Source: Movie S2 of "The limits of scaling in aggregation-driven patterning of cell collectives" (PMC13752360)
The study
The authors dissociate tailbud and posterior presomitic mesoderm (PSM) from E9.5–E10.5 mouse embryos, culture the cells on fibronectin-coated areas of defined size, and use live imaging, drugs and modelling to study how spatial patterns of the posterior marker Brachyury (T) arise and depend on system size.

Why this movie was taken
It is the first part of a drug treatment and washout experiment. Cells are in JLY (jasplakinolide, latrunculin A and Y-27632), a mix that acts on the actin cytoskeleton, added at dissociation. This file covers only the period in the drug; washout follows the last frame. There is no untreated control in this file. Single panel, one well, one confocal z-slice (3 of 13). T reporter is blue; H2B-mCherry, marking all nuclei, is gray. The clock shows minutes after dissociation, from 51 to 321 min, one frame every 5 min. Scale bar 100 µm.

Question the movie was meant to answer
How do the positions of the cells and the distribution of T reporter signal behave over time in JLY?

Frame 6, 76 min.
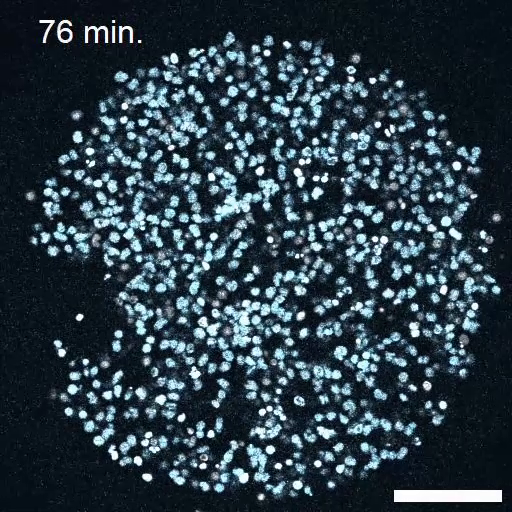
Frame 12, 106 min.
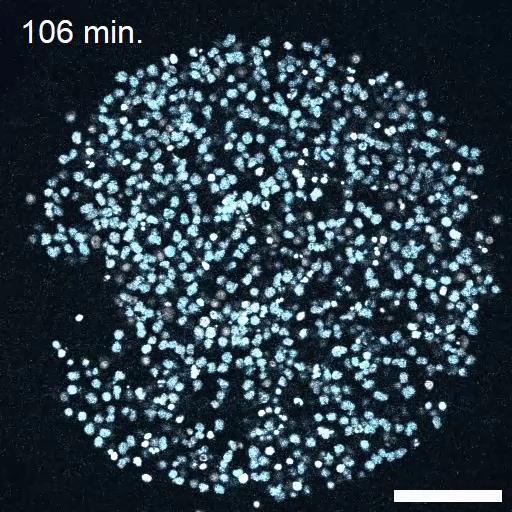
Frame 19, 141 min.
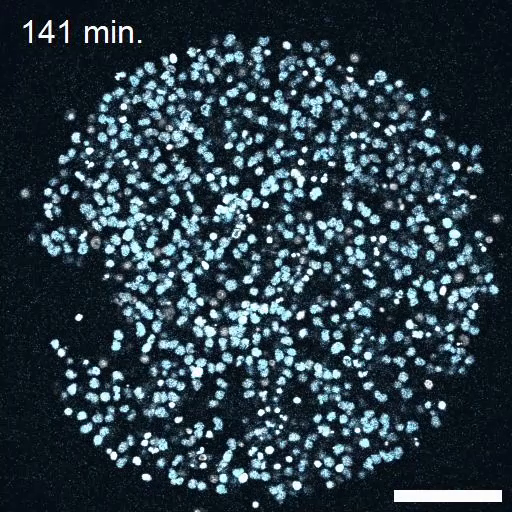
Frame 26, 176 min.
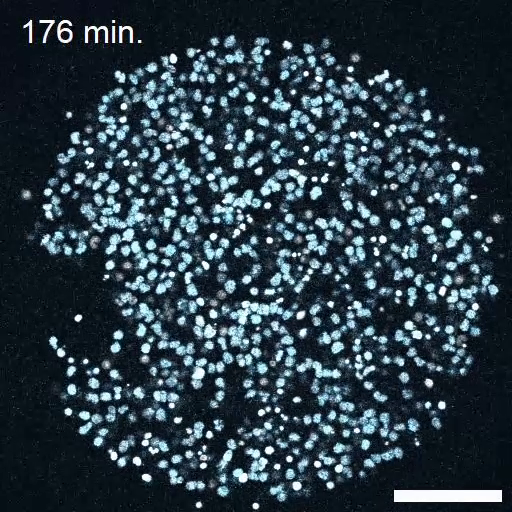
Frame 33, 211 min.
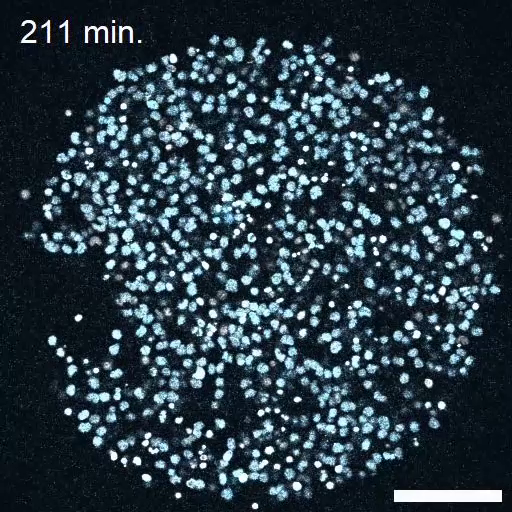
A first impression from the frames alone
Anaphase sets separate, then return into contact within minutes instead of staying apart. Seen: a chromatin bar splits into two matching sets roughly 7-14 µm apart. The sets touch again, usually within 5-15 minutes, and some re-expand as T-positive nuclei. Known: actomyosin cleaves the cell, while microtubules segregate chromosomes, so furrow failure is expected in JLY. Less expected is the speed of the return, about 10 µm closed within one to three frames while interphase nuclei shift only about 1 µm in 25 min. That contrast suggests an internal force, such as spindle disassembly, dynein-driven centrosome clustering or elastic recoil of an uncut cell, rather than drift. The mechanism is inference; no membrane or microtubules are marked.

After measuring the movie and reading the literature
Separated chromosomes fall back together when actin is jammed
In one well of mouse tailbud cells kept in an actin-jamming drug mix, all 17 clear divisions pulled their two chromosome sets about 10 µm apart and then let them slide back into contact, typically within 10 minutes, which none of 32 undrugged divisions did by the same test.

What could not be tested comes first: no membrane, tubulin or centrosome is marked, only one JLY well exists, and scoring was not blind. The result is about where chromosomes go, not about what moves them.

A dividing animal cell pulls its chromosomes apart with microtubules, then cuts itself with an actin-myosin ring. JLY acts on actin turnover and Rho kinase, so segregation without a cut is expected. In this well, 17 of 17 clear, followable anaphases separate (median maximum 9.5 µm) and then return until no gap is resolvable, a median of 10 min later (range 5-20), at about 0.46 µm/min. Centres settle about 5 µm apart, so the first reader's '10 µm in one to three frames' is about twice too much. Ordinary motion does not explain it: 0.5% of neighbour pairs close by 3 µm in 5 min. One less clear event near frame 25 ends as two bodies that stay apart and may be an exception.

By the same test, none of 32 untreated anaphases in Movie S5 return, nor 0 of 17 at frames 52-126 of Movie S3, captioned as the same example after washout. Three findings weaken this. First, the zero in S5 depends on a distance limit: on loss of gap alone, 5 of 32 untreated pairs touch, some perhaps through neighbours. Second, distances were not normalised to cell size, and JLY sets start closer together. Third, early S3 is mixed: 3 of 6 return, and these are at frames 32, 39 and 40, while frames 3, 8 and 34 do not. I therefore claim a contrast with untreated and late-washout divisions, not a steady recovery. Crowded tracks in S5 sometimes hop to neighbours, inflating its late distances.

The best reading, about 80% likely, is failed or regressed cytokinesis, with both sets lying in one small round cell after spindle disassembly. That is an inference. The proposed internal force is untested: rounding of an uncut cell and motor-driven clustering predict the same curves at 5-min sampling. A short hold before return in two cells (frames 5, 35) is only a hint.

Nothing in the paper text I read mentions division in JLY; its figures and SI could not be opened. The nearest paper I opened, PMC4910772, shows blocked cytokinesis giving binucleate cells live. What is left as new is the return curve in these cells. Practically, JLY wells used as movement-only controls probably also contain cells that fail to divide. Membrane and tubulin imaging every 30 s would decide it.

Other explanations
(1) Division completes and two rounded daughters are pressed together: about 12%. For: no membrane label; gap alone, without a distance limit, counts 5 of 32 untreated S5 pairs as touching, and the S3 frame 88 pair reaches 6.8 µm with no gap at 30 min, just outside the window. Against: JLY sets close to about 5 µm in 17 of 17, among cells that hardly move.
(2) Smaller JLY cells and nuclei make the absolute 7 µm limit easier to meet: real as a bias, about 5% as the whole explanation. For: JLY sets start closer (median 9.5 vs 12.3 µm); no size normalisation was done. Against: JLY distance falls to 5.0 µm by 15 min while S5 rises to 16.6 µm; part of that S5 rise is track-hopping.
(3) Drift or collision: under 2%. Against: neighbour-pair test, a check.
(4) Rotation or movement out of the slice: about 3%; possible for frames 22 and 51, not for the set.
(5) Dying cells that fragment and re-clump: under 5% for the selected set; true of some look-alikes that were excluded.

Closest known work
Nearest opened: PMC4910772 (keyword passages). Live chromosome imaging every 5 min shows that long fibres caught in the contractile ring impair cytokinesis and leave binucleate cells. Same: segregation, then failed cytokinesis. Differs: mechanical block, human cancer line; no return distances in the passages read. Also opened: PMC1853238 (keyword passages, a check, returned only references; abstract): Plk1 inhibition at anaphase blocks spindle elongation and cytokinesis. It lists Martineau et al. 1995 on dihydrocytochalasin B in HeLa cells, which I did not open. Not opened: PMC2033295 (cytochalasin B makes multinucleate cells as a routine assay); PMC7759381 (forces moving asters apart in frog egg cytoplasm). From memory, untested: endomitosis in megakaryocytes and cytochalasin-treated oocytes, where separated sets rejoin; a check did not retrieve them. Left as new: only the measured return curve (17 of 17, about 0.46 µm/min) in JLY-treated mouse tailbud/PSM cells, with untreated and washout comparison.

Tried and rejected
Template matching for paired bars gave mostly false hits; replaced by a shape detector. The first S5 search picked up clock lettering; redone with masks. Sensitivity of the contact test, JLY / S5 / late S3 / early S3: under 7 µm with gap 0.75 or 0.5: 17 / 0 / 0 / 3; under 8 µm: gap 0.75: 17 / 0 / 0 / 3, gap 0.5: 17 / 1 / 0 / 3; under 9 µm: gap 0.75: 17 / 3 / 0 / 3, gap 0.5: 17 / 5 / 0 / 3; no distance limit: gap 0.75: 17 / 5 / 1 / 4, gap 0.5: 17 / 6 / 2 / 5. So the zero in S5 depends on the distance limit, though the contrast survives every setting. Several S5 and S3 tracks hop to neighbours (a check overlays); the S3 overlays of a check were not shown, as the picture limit was reached, so S3 tracks rest on the unmarked strips and numbers. A steady post-washout recovery was considered and dropped. Not done: blind scoring, size normalisation, following merged cells into S3.

